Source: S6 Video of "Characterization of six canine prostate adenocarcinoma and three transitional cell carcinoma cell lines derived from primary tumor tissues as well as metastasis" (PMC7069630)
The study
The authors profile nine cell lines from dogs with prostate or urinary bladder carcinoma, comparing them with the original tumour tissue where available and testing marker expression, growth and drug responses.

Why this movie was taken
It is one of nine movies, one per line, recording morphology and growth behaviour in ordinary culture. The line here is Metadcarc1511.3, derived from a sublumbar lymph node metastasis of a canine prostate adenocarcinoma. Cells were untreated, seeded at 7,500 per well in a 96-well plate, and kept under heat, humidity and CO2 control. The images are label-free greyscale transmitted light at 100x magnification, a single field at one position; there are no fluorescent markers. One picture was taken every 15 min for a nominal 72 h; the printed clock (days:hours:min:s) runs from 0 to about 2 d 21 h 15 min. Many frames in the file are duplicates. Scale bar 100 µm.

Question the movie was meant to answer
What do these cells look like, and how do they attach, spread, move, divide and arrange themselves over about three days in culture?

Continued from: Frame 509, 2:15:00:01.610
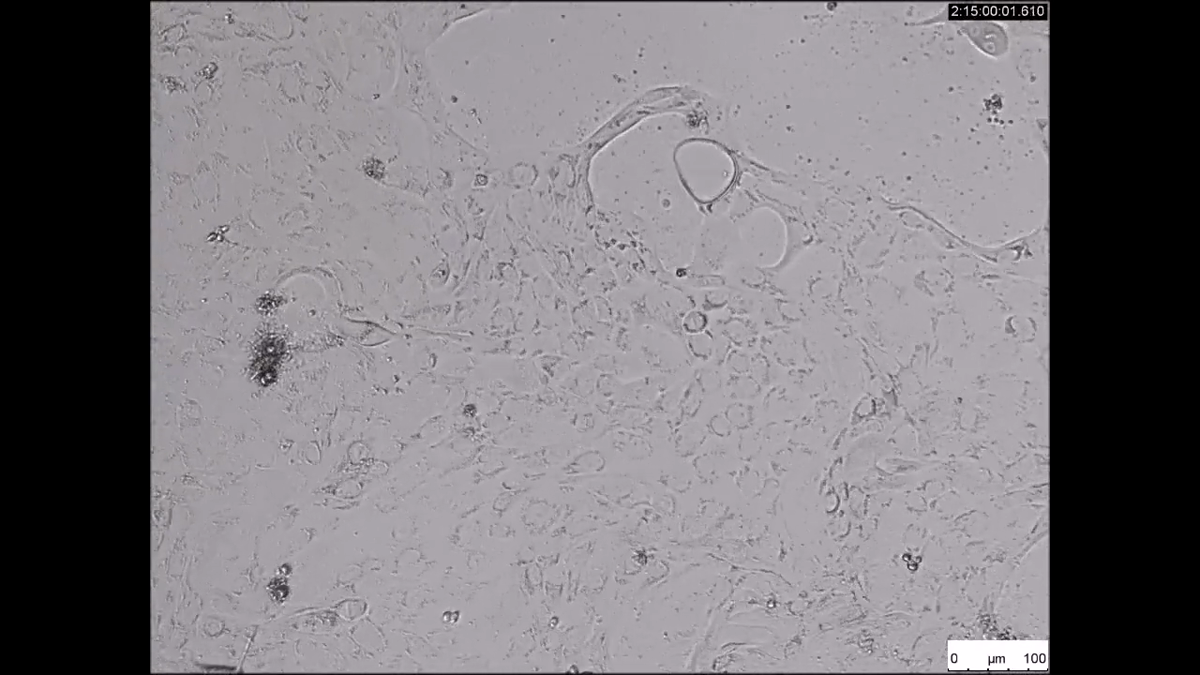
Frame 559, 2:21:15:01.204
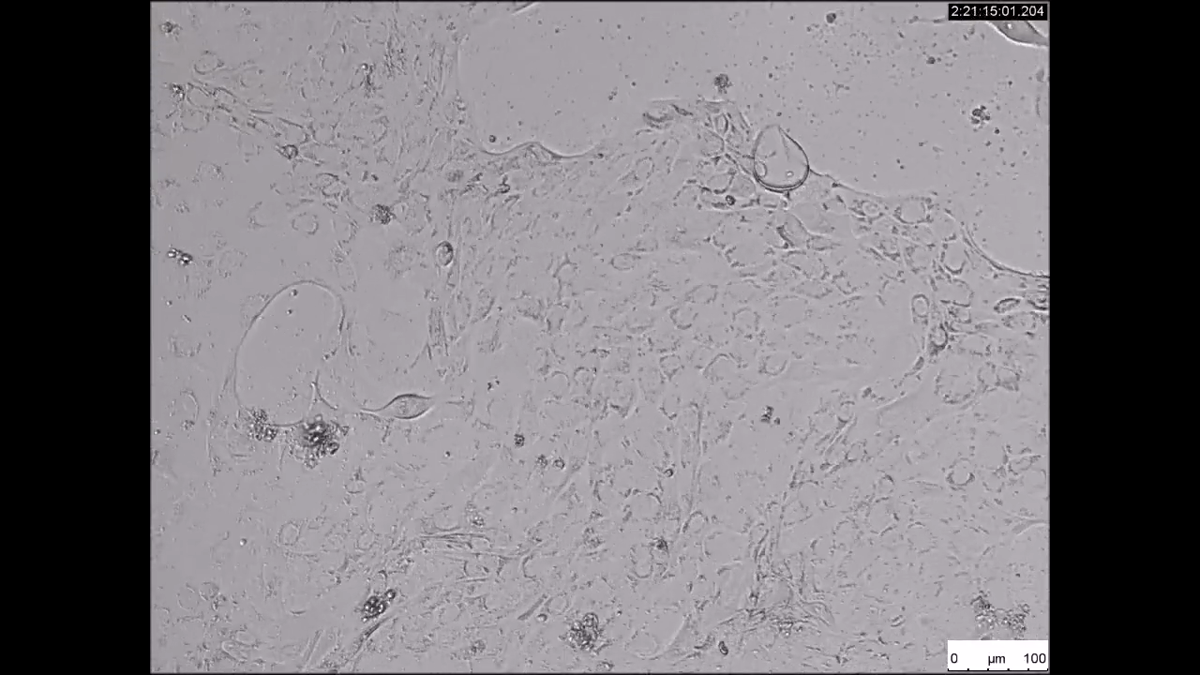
The culture ends the movie still crawling to fill gaps while tension opens others. Cells fill the space under the arched arm by about 65:00 and most of the remaining gap by 66:00, so the arm merges into an advancing sheet edge and the vacuolated cell becomes part of it. Its vacuole is round from 66:00 to 68:00, then a creased teardrop by 69:15, probably deformed by neighbours pulling on it.

The left hole enlarges progressively, fastest after about 67:00, growing from roughly 80 to 140 µm long between 66:00 and 69:15, and its lower rim now runs through the dead clusters. Dead cells may leave a weak spot, but collective pulling could explain it equally well: the cells below the hole drift away as others move up from the lower edge, and aligned streaks appear between them.

The spindle cell beside the hole shortens at 68:15 and re-extends without visible division. Overall, this line forms a cohesive, highly motile, contractile sheet, not a stable monolayer.

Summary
These metastatic prostate carcinoma cells combine lamellar spreading, cell-cell cohesion and contractility, probably through integrins, cadherins and actomyosin. At 0 h, many are already attached as flat islands, spindle cells and strands, alongside refractile round cells. Division is frequent early: one cell rounds up, splits by 45 min and re-flattens by 1:45, and at least six more do so between about 6:30 and 8:45. By 10:30, flat cells fill spaces that taut strands had bordered, and by 19:15 the upper group and main island have joined. Tension also tears contacts. Single cells retract and open holes from about 21:15, and a linking strand parts at 25:30–26:30. By 36:45 a broad sheet covers much of the field but still contains holes. From then on, it repeatedly opens and closes gaps: one starts at about 43:00 where a cell balls up, is large by 45:30 and closes by 51:15, while another near the left nearly closes at about 61:00, then widens and remains at 69:15. Dying cells appear from 27:45, the largest at 57:30–60:00. Division, spreading and immigration probably all contribute to growing coverage, though their shares are unknown.

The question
The movie answers this in large part. It shows morphology and arrangement clearly: flat epithelial-like cells with granules around the nucleus, spindle cells, and occasional vacuolated or giant cells (0 h, 10:30, 54:15). Separate groups become a cohesive but mobile, contractile sheet that remains incomplete (36:45–69:15). Spreading and migration are also clear. Initial attachment is only partly covered, because many cells have attached before the clock starts. Division is well supported by sphere-to-doublet sequences (0:45, 6:30–8:45, 14:00, 26:15), but not every rounding cell divides (1:00, 24:30–25:30), and faint boundaries and cells crossing the field edge prevent a reliable rate. One field cannot show how representative this is. In the companion movie of the primary-tumour line from the same dog, the filmed field is almost covered by 36:45, without large lasting holes. The two metastasis lines are reported to differ from that line in phenotype and doubling time (PMC8812184), but density could also explain the contrast.

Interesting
1. The vacuolated cell carries a cavity that lasts for days, widens from about 43 to 60 µm between 17:30 and 39:30, then holds its size while deforming with the sheet. It could be an intracellular lumen reflecting glandular secretion, or a swollen vacuole. I am confident that it persists, widens and deforms, but not of its origin. Confocal imaging with membrane, apical and lysosomal markers would distinguish these.

2. Holes can start where single cells abruptly retract (21:15, 43:00) and then widen under apparent tension. Only the last large one comes to border dead clusters (69:15). Modelling suggests that collective motion alone can open holes in monolayers (PMC13469578). My confidence in single-cell triggers and tension is moderate, and in a role for death low. Myosin inhibition, laser cutting and live caspase reporters would test these.

3. A free oval, probably two sister cells, remains unspread for over 13 h yet divides into about four cells at 13:45–14:15, re-compacts and finally spreads at about 16:30. These cells may therefore cycle with little substrate spreading, with cell-cell adhesion perhaps substituting for it. This is one case, so confidence is moderate for the division and low for the cause. Nuclear and membrane labels would settle the cell number, and non-adhesive wells with and without cadherin blocking would test the rest.

